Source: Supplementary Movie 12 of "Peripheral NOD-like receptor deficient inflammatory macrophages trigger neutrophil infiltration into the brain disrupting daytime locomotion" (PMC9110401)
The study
The authors use zebrafish larvae lacking the NOD-like receptor gene nlrc3l, known from earlier work to have abnormally activated macrophages and no microglia, to test how immune cells affect the brain and daytime swimming.

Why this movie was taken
It is part of a set comparing neutrophils in larvae with and without a macrophage rescue transgene. This larva is a living 5 dpf nlrc3l mutant carrying mpeg1:nlrc3l, which expresses normal nlrc3l in macrophages. Neutrophils are green (lyz:GFP); the grey background appears to be transmitted light (not stated). Single panel showing the brain region and surrounding head. Imaged by confocal every 30 s for 15 min; the printed clock is minutes:seconds. The companion movies are maximum projections of 25 slices over 125 µm with a 20x objective; this one is probably the same, but its full description was not available. Scale bar 50 µm.

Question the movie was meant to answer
Where are neutrophils in and around the brain of this larva, and how do they behave over 15 minutes?

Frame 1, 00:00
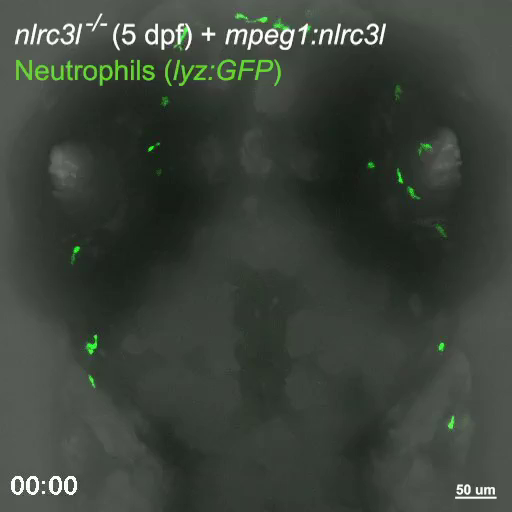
Neutrophils are the fast-moving patrol cells of this larval head. They crawl on an actin-driven leading edge through loose connective tissue and skin, and in healthy larvae few normally enter the brain, where resident microglia, themselves derived from macrophages, do the immune surveillance. From earlier work, loss of nlrc3l, a brake on inflammation, leaves macrophages abnormally activated and the brain without microglia. This mutant has normal nlrc3l returned to its macrophages, so the movie probes whether correcting those cells influences where neutrophils go, without restoring the gene in neutrophils themselves.

At the start, roughly twenty lyz:GFP-positive neutrophils lie scattered around the snout, over and around both eyes, and along the sides of the head behind the eyes. The brain between and behind the eyes holds no obvious neutrophils. That peripheral pattern is what a quiet brain would look like, though one larva cannot show that the transgene caused it, and a projection would not reveal the depth of cells overlying the eyes.

Many cells are elongated, and one behind an eye is bent and branched, shapes typical of crawling neutrophils; a few are compact and may be pausing or seen end-on. Whether they are actually moving needs the next frames.

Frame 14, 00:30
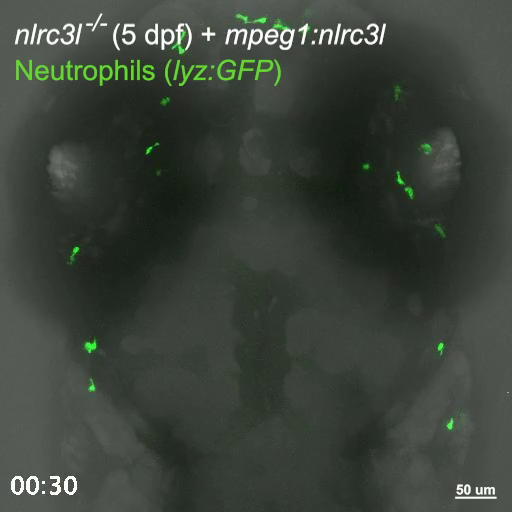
The neutrophils are active: within 30 s many change shape, and a few shift by about 5 µm, which settles the earlier question of movement. The branched cell behind one eye has pulled in its long arm and become compact, probably because actomyosin contraction retracted a protrusion that was not sustained. Its neighbour just tailward has moved a few micrometres further tailward, with its bulk now toward that end, as if its contents were flowing into a new front. At the opposite eye, the cell beside the lens has rounded up, a small cell on the inner side has shifted toward the midline, and two cells near the lens have drawn closer together. Because these changes differ in direction from cell to cell, they are not simply the larva drifting.

The other cells behind that eye barely move, so activity is uneven. No neutrophil has appeared in the brain between and behind the eyes. This looks like local probing, but one interval cannot show directed travel.

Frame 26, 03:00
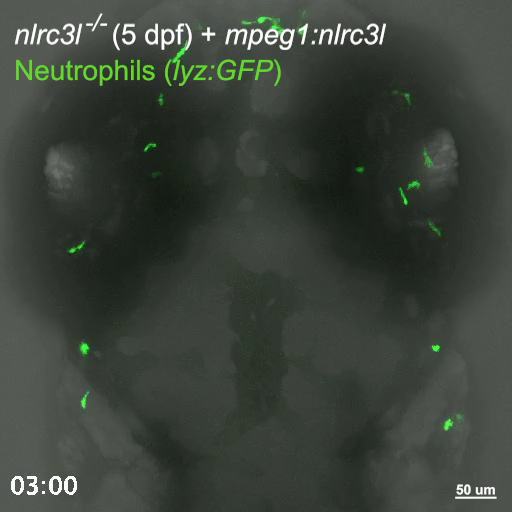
The neutrophils are crawling, but each follows its own course. The tailward neighbour behind one eye now supports the idea of a new front. Its leading side broadened and split into two arms by 01:30; one arm then advanced while the other shrank into a thin trailing rear, and the cell covered about 20 µm in 2.5 min, mostly after 01:30. This probably reflects competing actin-rich protrusions, with the winner pulling the body while myosin contracts the rear. The compact cell beside it mostly changes outline in place, and the cell at that eye's rear margin rounds up, then elongates along a new axis, reorienting with little travel.

At the opposite eye, two neutrophils meet and separate, apparently passing each other, although their overlap makes identities uncertain. The cell at the lens stretches out again. The head drifts about 4 µm sideways, which explains only about half of the small inner cell's further shift toward the midline; the rest, mostly before 02:00, is its own crawling, after which it stays nearly in place.

With no shared direction or gathering point, this resembles patrolling more than recruitment, and no neutrophil is seen entering the brain.

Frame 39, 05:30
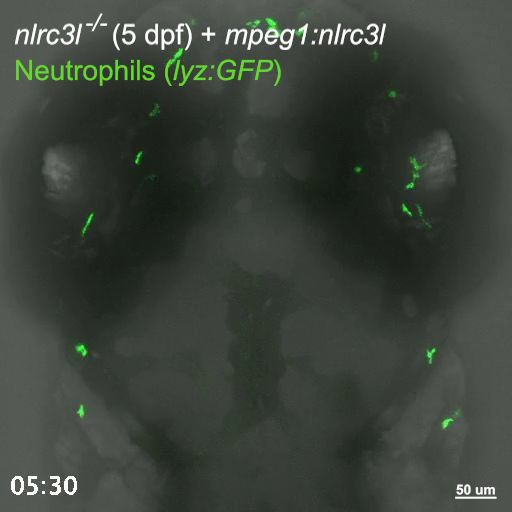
The neutrophil at one eye's rear margin turns its earlier reorientation into travel. First it sends a long front toward the snout while its rear stays put, bending the cell by 04:00. The rear then pulls in and the cell becomes a straight rod, about 35 µm further on. This front-then-rear sequence fits actin-driven extension followed by myosin contraction. Its average of about 14 µm/min is ordinary for a zebrafish neutrophil: a reported average for wound-directed migration is about 15 µm/min (PMC10427629).

Two cells on the same eye's inner side crawl tailward and outward, roughly the opposite way, so no single attractant seems to guide them all. At the other eye, one cell leaves the lens edge and branches, while the two neighbours that had met move apart and each nears another cell. These loose pairs could reflect contact or merely overlap at different depths.

Behind the eyes, the tailward crawler slows and compacts, and a compact cell on the opposite side branches. No neutrophil is seen entering the brain.

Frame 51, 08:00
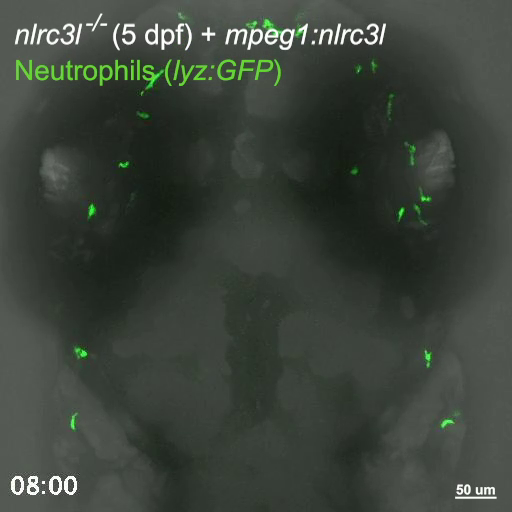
The neutrophils alternate between travel and pause. The rod-shaped cell at one eye's rear margin now slows at its front while its tail keeps pulling in, so it shortens into a compact body about 15 µm toward the snout, probably with myosin contraction outlasting protrusion at the front. The nearby cell on that eye's inner side grows a second arm by 06:00, then turns outward along a new axis. Farther toward the snout, another neutrophil stretches out and crawls tailward and outward, about 40 µm in all.

Several cells here share that heading, so a local cue or tissue track is possible, but they do not gather. At the other eye, two neighbours along the lens briefly form one continuous strand, then part; contact and overlap remain indistinguishable.

Behind the eyes, the tailward crawler lengthens and moves again, showing its earlier compaction was a pause, while the others mostly reshape in place. No neutrophil is seen entering the brain.

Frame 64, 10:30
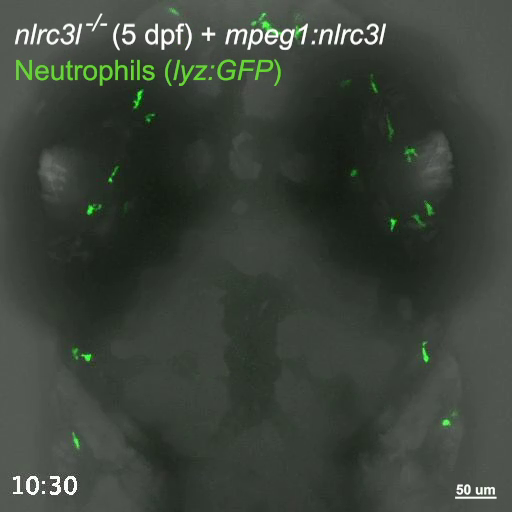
One fast transit crosses the brain region while the other neutrophils keep crawling around it. At 10:00, a broken line of lyz:GFP signal, about 80 µm long with a dimmer fragment beyond it, runs obliquely tailward and outward from near the midline over the brain behind the eyes, absent at 09:30 and gone by 10:30. No crawler here is nearly that fast, so this is probably a neutrophil swept along in blood, caught at several positions as the stack was scanned; a similar one-frame row of spots is labelled circulating in the study's companion movie of a mutant without the transgene. A drifting particle outside the larva is possible, and nothing shows a cell leaving a vessel or settling in the brain.

Behind one eye, the compact body that had reshaped in place is probably two overlapping neutrophils: a bright one stretches inward by 09:30 and draws about 10 µm off a dimmer one. The tailward crawler beside them advances nearly 25 µm.

On one eye's snout side, a neutrophil fills its leading tip, forks by 09:30, then loses one arm and draws in its long rear, again suggesting competing fronts. Another pauses until about 09:00, then stretches tailward and outward. Neutrophils at the front of the other eye also move tailward, strengthening the idea of shared tissue tracks or cues.

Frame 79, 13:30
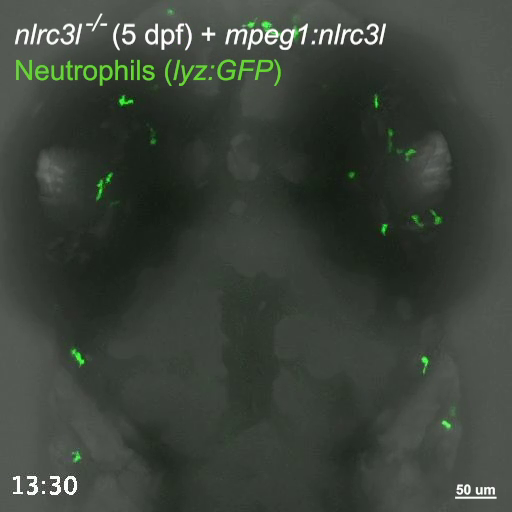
A second brief lyz:GFP transit supports the idea that neutrophils circulate past the brain without settling. At 11:30 two dim fragments about 35 µm apart appear near the midline between the eyes, absent at 11:00 and 12:00. They could be one blood-borne cell caught twice or two cells, and a drifting particle remains possible.

Crawling neutrophils now diverge, weakening the shared-track idea. At one eye, a compact cell near the lens stretches into a rod, then draws in its rear, moving nearly 30 µm toward the snout until it lies beside a neighbour. Contact is unproven. Farther snoutward, one neutrophil forks and turns outward, while the cell beside it extends a thin process and its bulk follows, as if the cell body were flowing into the new front. At the front of the other eye, a rounded neutrophil sends a similar thin process tailward by 13:00.

Behind the eyes, the dim and bright bodies that had separated close up again until their outlines run together, the tailward crawler gains about 20 µm, and another compacts, then re-extends. None is seen settling in the brain.

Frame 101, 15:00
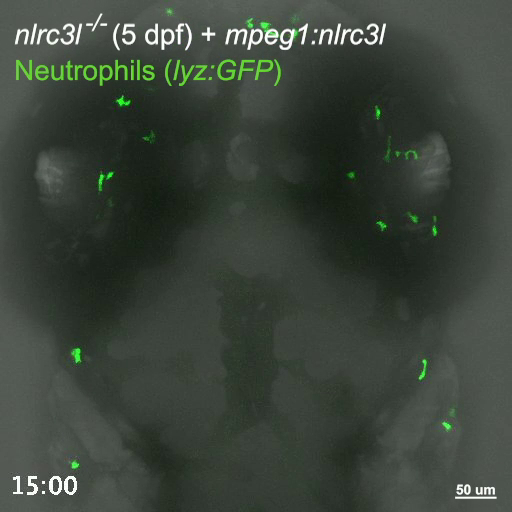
The neutrophils end the recording still crawling and reshaping around the brain. Behind one lens, a broad neutrophil narrows into a tailward-pointing rod with most of its contents in the tailward end and a thin rear, probably as actin extends the front and myosin draws the rear after it. At the front of the same eye, the cell that sent a thin process tailward now has its bulk at the tailward end and only a slim trailing arm, supporting the idea of flow into a new front. Its snoutward neighbour advances about 12 µm, while the cell at the lens bends into an arch, perhaps around an obstacle.

At the other eye, the paired cells keep two distinct bodies whose outlines touch at one end, so contact and overlap remain indistinguishable. Behind the eyes, one neutrophil elongates along the head's edge, and the two bodies on the opposite side condense into one broad outline. At 14:30 one faint spot, roughly the size of a cell, lies near the midline toward the rear of the brain, absent at 14:00 and gone by 15:00; it may be a third circulating neutrophil, but is barely above background.

Over 15 minutes, neutrophils patrol peripheral tissue without clear gathering, and none visibly settles in the brain. This fits a quiet brain, but crediting macrophage rescue requires the mutant comparison and more larvae.

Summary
Neutrophils patrol the tissue of the head by crawling. Actin-rich protrusions probably compete to lead while myosin contraction draws in the rear. At 00:00 about twenty lyz:GFP-positive neutrophils lie at the snout, around the eyes and along the sides of the head, with none obvious in the brain between and behind the eyes. By 03:00 one cell behind an eye has split its front and followed one arm tailward while the other became its rear. By 05:30 a cell at that eye's rear margin has bent toward the snout, then pulled in its rear, averaging about 14 µm/min, and by 08:00 it has compacted. Travel and pauses alternate through 10:30, and several eye-associated cells briefly share a tailward heading before diverging by 13:30. Brief signals appear over the brain at 10:00, 11:30 and, very faintly, 14:30, probably neutrophils carried in blood. At 15:00 the cells are still reshaping around the periphery, without clear gathering. From earlier work, nlrc3l restrains macrophage activation, so this larva tests whether correcting macrophages keeps neutrophils out of the brain.

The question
The neutrophils of this larva sit mainly around the brain, at the snout, eyes and sides of the head. They crawl, pause, branch and turn independently, and none visibly settles in the brain over 15 minutes. The movie answers this partly. Location is consistent from 00:00 through 03:00, 08:00 and 10:30 to 15:00, and behaviour shows best between 03:00 and 08:00. The transits at 10:00, 11:30 and perhaps 14:30 are the only signals over central brain, and none persists to the next time point. If this is a projection, cells overlying tissue at different depths cannot be placed, and dim or deep cells may be missed. In the study's companion movie of a mutant without the transgene, several neutrophils linger in the brain throughout, whereas the heterozygous sibling shows none, so this larva resembles the sibling more. Each is one larva, so crediting macrophage rescue needs more.

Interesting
Neighbouring neutrophils differ in persistence. Behind one eye, one cell travels about 95 µm tailward by 15:00 once head drift is allowed for, while the body just snoutward, probably two overlapping neutrophils that part and rejoin, stays in place. The difference is clear here; its cause is unknown. It could reflect local cues, adhesion or activation state. Longer depth-resolved tracking with an actin or PI3K reporter would help.

The brief signals at 10:00 and 11:30 could be circulating neutrophils passing without arrest. I am moderately confident, since no crawler is that fast and the untreated-mutant movie labels a similar one-frame row of spots as circulating, but drifting particles remain possible; the 14:30 spot is too faint to judge. No such signal was found over the brain in the sibling or in a wild-type larva with the transgene, so more transits may occur here, though the numbers are tiny. Faster imaging with a labelled endothelium, such as kdrl:mCherry, would show whether they lie inside vessels.

About half the visible neutrophils stay near the eyes, where some form close pairs and others briefly share headings. They may follow vessels or loose tissue around the eye, or contact one another. I have low confidence in guidance or contact. Vessel and matrix labelling, membrane markers and comparison with wild-type siblings could test this.

